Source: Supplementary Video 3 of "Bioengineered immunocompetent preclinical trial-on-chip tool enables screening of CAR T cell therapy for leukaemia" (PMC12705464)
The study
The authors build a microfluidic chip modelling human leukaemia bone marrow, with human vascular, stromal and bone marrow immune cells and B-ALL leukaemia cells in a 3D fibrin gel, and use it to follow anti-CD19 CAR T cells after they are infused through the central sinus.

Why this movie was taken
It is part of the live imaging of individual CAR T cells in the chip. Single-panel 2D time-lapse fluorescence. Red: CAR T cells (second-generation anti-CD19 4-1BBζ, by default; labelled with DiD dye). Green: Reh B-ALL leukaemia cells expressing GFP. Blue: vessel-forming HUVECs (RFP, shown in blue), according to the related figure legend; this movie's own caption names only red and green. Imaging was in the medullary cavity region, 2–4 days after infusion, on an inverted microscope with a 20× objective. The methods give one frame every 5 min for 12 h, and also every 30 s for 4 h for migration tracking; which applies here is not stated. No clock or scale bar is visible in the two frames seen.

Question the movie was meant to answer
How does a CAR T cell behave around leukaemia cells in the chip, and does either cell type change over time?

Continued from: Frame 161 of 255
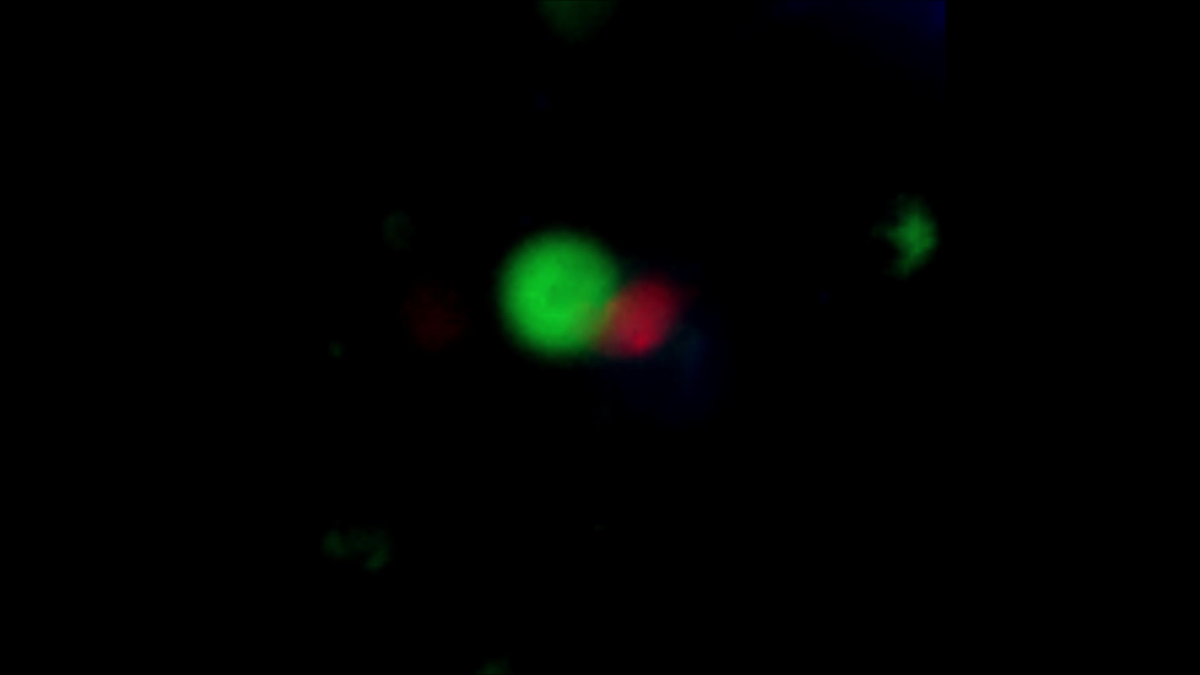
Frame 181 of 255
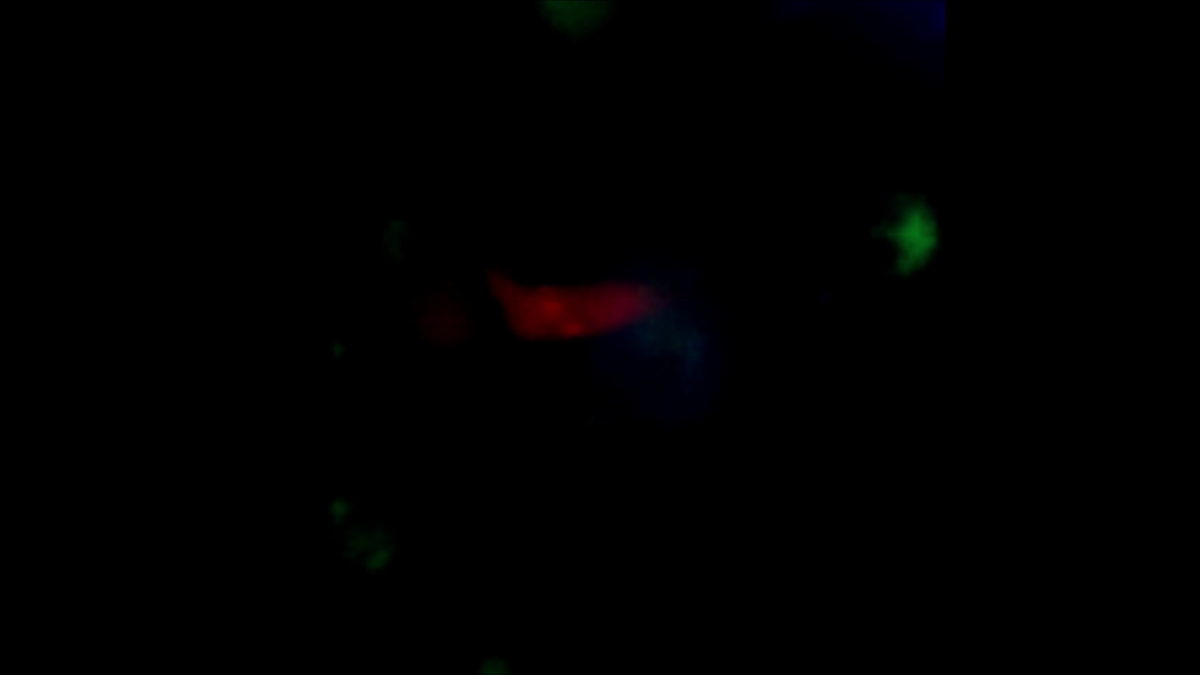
The leukaemia cell abruptly loses all visible GFP soon after the CAR T cell spreads across it, the first change here that fits killing. Between frames 166 and 176 the T cell drives a broad lobe over or under the target until it spans nearly the target's full width. This probably enlarges the contact available for CAR–CD19 binding. Meanwhile the target's edge blurs and its central GFP falls by about a sixth, although the T cell stays sharp and the distant GFP-positive body does not dim. The T cell is therefore probably wedging the target out of the focal plane, though slight leakage could contribute. The target is still bright through frame 180, then less than 1% of its displayed GFP is left at frame 181, one image later.

Perforin pores or membrane rupture could release cytosolic GFP this fast. The distant body keeps most of its GFP, so a general loss of signal is unlikely, and no wider blurred glow replaces the target, as simple defocus should give, although the display hides very weak signal. The T cell may still have dislodged the target from view, or time points may be missing. Without a death marker, lysis is likely but unproven.

The T cell remains elongated, with a thin process now reaching past the target's former edge. The dim DiD-labelled cell moves back toward the vacated space, perhaps as strained fibrin relaxes.

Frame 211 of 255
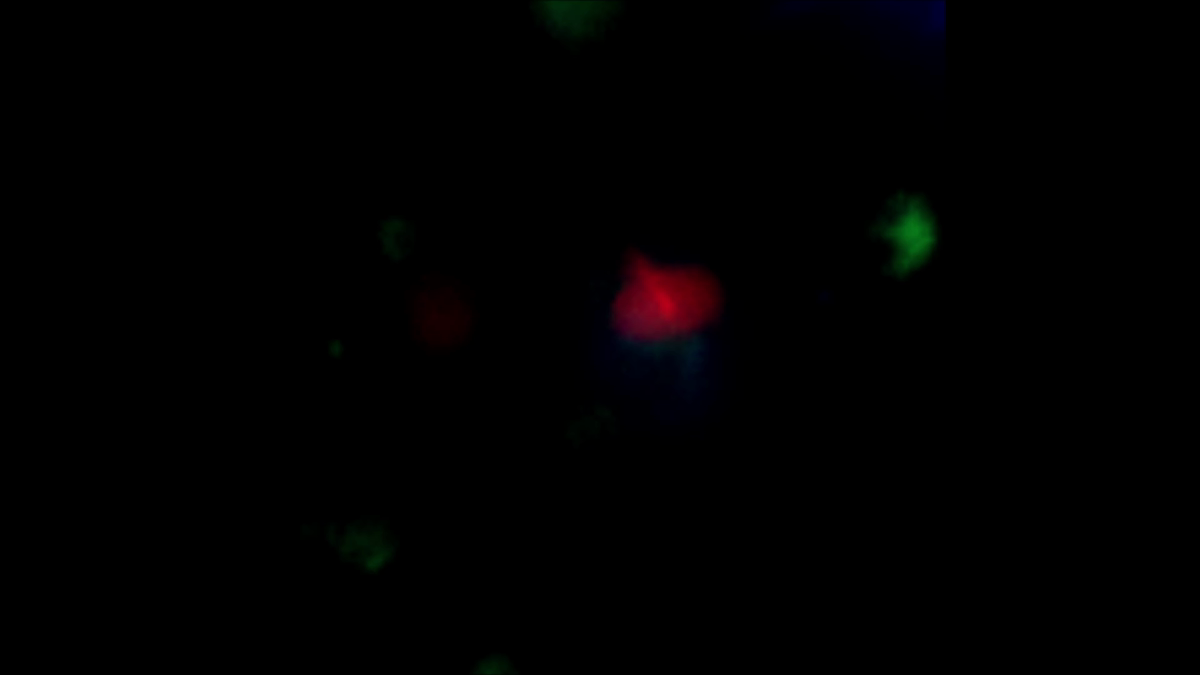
The CAR T cell leaves the site of its lost target and settles against the HUVEC-channel structure. By frame 186 it has drawn in the thin process across the old contact, by frame 191 it has shortened, and by frame 196 its body has moved onto the structure's edge. Myosin contraction at the rear probably drives this. Release after a kill would fit, but so would losing a dislodged target: the vacated site regains no GFP and shows no visible remnant.

The cell then mostly stays put while changing shape, sending a lobe down the structure's flank at frame 206 and raising a pointed process by frame 211. Its DiD patches have merged into an oblique band, perhaps folded membrane. Adhesion to this cell-sized structure or renewed searching could explain the pause.

The weak GFP signal overlapping the structure persists alongside the T cell, so no second killing is evident. It had already come back into view gradually during the target contact, as other out-of-focus GFP bodies brightened, so its changes follow slow focus drift rather than gain or loss of GFP. A faint GFP patch nearby fades and returns with the same bodies, so it is not a new arrival.

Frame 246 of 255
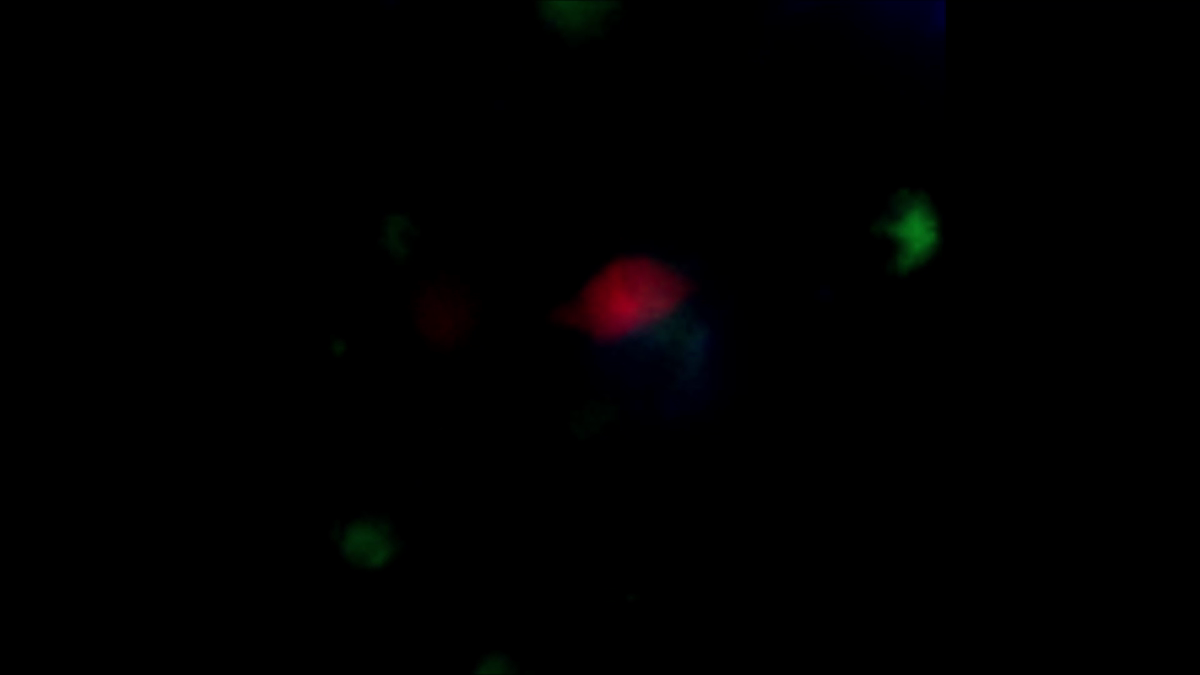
The CAR T cell is searching from a nearly fixed base: it keeps its body on the edge of the HUVEC-channel structure and sends out short-lived protrusions, mostly toward the side where its target was lost. A bent process at frame 217 is drawn in by frame 223, a narrow knobbed one at frame 234 gives way to a broad lobe by frame 240, and by frame 246 a thin process points in a new direction. Repeated actin-driven extension and myosin-driven withdrawal would do this. The body creeps toward that side by about a third of the lost target's width, so adhesion or fibrin confinement probably still holds it. Its motility shows it survived the encounter, but no GFP-positive target reappears to test whether it can engage again.

The weak GFP signal beside it persists, again giving no evidence of killing. The distant dim GFP-positive body looks rounder and brighter from frame 241, probably because the small mobile spot beside it now overlies it, so this need not be a leukaemia cell rounding up.

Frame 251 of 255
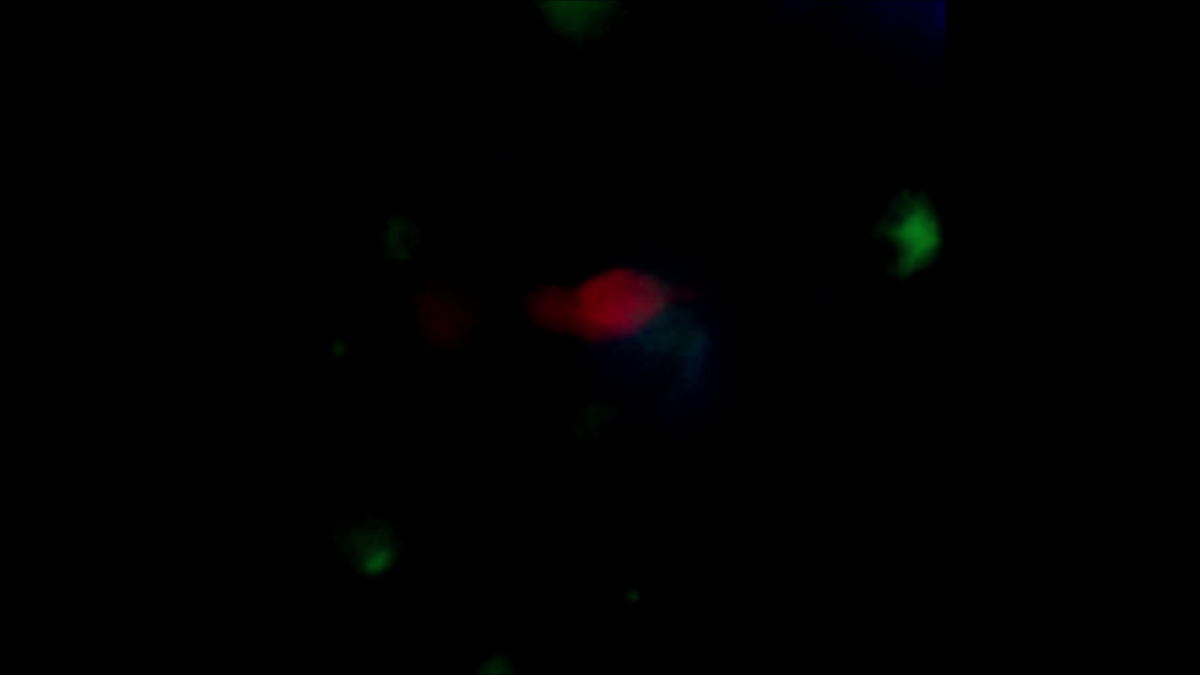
The CAR T cell turns its latest probe into a migration step, moving into the gap between itself and the dim DiD-labelled cell, where its target once lay. The thin process of frame 246 has widened into a blunt, dimmer lobe that reaches further out. The opposite margin has drawn in, leaving a faint tail over the edge of the HUVEC-channel structure. Actin probably pushes and widens the front while myosin squeezes the body forward, and the tail suggests that the rear still adheres or is slow to retract. The body has moved only a little, so this could be another reversible probe.

No intact GFP-positive target lies at the new front, so this looks like searching rather than engagement. The weak GFP beside the cell persists.

The distant dim GFP-positive body now has its brightest GFP at one side. Its fixed bright edge lies there and the mobile spot probably overlies it, so this is likelier a drifting particle over debris than a leukaemia cell changing shape; no T cell visibly touches it.

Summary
CAR T cells crawl by extending an actin-rich front and contracting the rear, and CD19 recognition can trigger delivery of perforin and granzymes. The movie holds 51 different images, each shown for five frames: about 4 hours if the interval was 5 min, or about 25 min if it was 30 s, which is not stated. The first two images (frames 1–10), without a target, very probably belong after the last one. They continue the T cell's shape from frame 251, and dim GFP bodies already show a brightness they otherwise reach only late, by slow focus drift. The story therefore begins at frame 11, with a round, evenly GFP-filled leukaemia cell already beside the T cell; its arrival was not recorded.

The T cell probes nearby until frame 46, reaches the target by frames 51–56, then repeatedly retracts, slides around it and spreads again through frame 161. This looks more like a mobile kinapse than a fixed synapse. Between frames 166 and 176 the T cell spreads across the target, which blurs while the T cell stays sharp, so it is probably being wedged out of focus. The target's GFP is gone at frame 181. The T cell then returns to the HUVEC-channel structure (frames 191–196) and probes, moving back toward the vacated site by frame 251.

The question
This movie answers the question partly. It clearly shows that the CAR T cell stays close to one leukaemia cell, changes shape repeatedly and renews apparent contact (frames 51–180), then stays motile after the target is lost. The leukaemia cell is round and GFP-positive until frame 180. One image later less than 1% of its displayed GFP is left, while a distant GFP-positive body keeps most of its own. Lysis is the likeliest reading, and no blurred glow remains as simple defocus should give. Displacement out of view or missing time points remain possible, because the display hides very weak signal and there is no remnant or death marker. The 2D view cannot prove contact, CAR signalling or granule release.

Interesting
1. The target loses its GFP in one image step, with no visible blebbing or shrinkage, after prolonged mobile contact. Elsewhere, killing of B lymphoma cells by cytotoxic T cells was all-or-none, whereas solid tumour cells could die from added sublethal hits (PMC8410835), so a single late lethal hit may fit better here than accumulated damage. In another study 4-1BBζ CAR T cells formed longer synapses than CD28ζ cells (PMC11721525); here the contact is long but mobile. Confidence is low to moderate. Faster z-stacks with a calcium reporter in the T cell, propidium iodide and a caspase reporter would test it, with CD19-negative Reh cells as controls.

2. The T cell appears to pull and push the target. The target moves toward the T cell at first contact (frame 56) and back when it withdraws (frames 61–66), is pushed away at frames 116 and 141–151, and returns when a lobe withdraws at frame 121. At frames 156–166 the dim DiD-labelled cell beyond it shifts too, returning by frame 181. Force at the contact could aid recognition or perforin action, and fibrin recoil could explain the returns. Confidence is moderate for force and low for function. Beads in the fibrin and partial myosin inhibition would test this.

3. The T cell returns to the HUVEC-channel structure after target loss and probes from there. This structure is faint, rounded and about cell-sized, so it may be a single endothelial cell or debris rather than a vessel. Adhesion to it might provide a base for searching, though fibrin confinement could do the same. Confidence is low, from one cell. Staining for an endothelial marker, and tracking many cells with ICAM-1 or VCAM-1 blocked, would separate these.

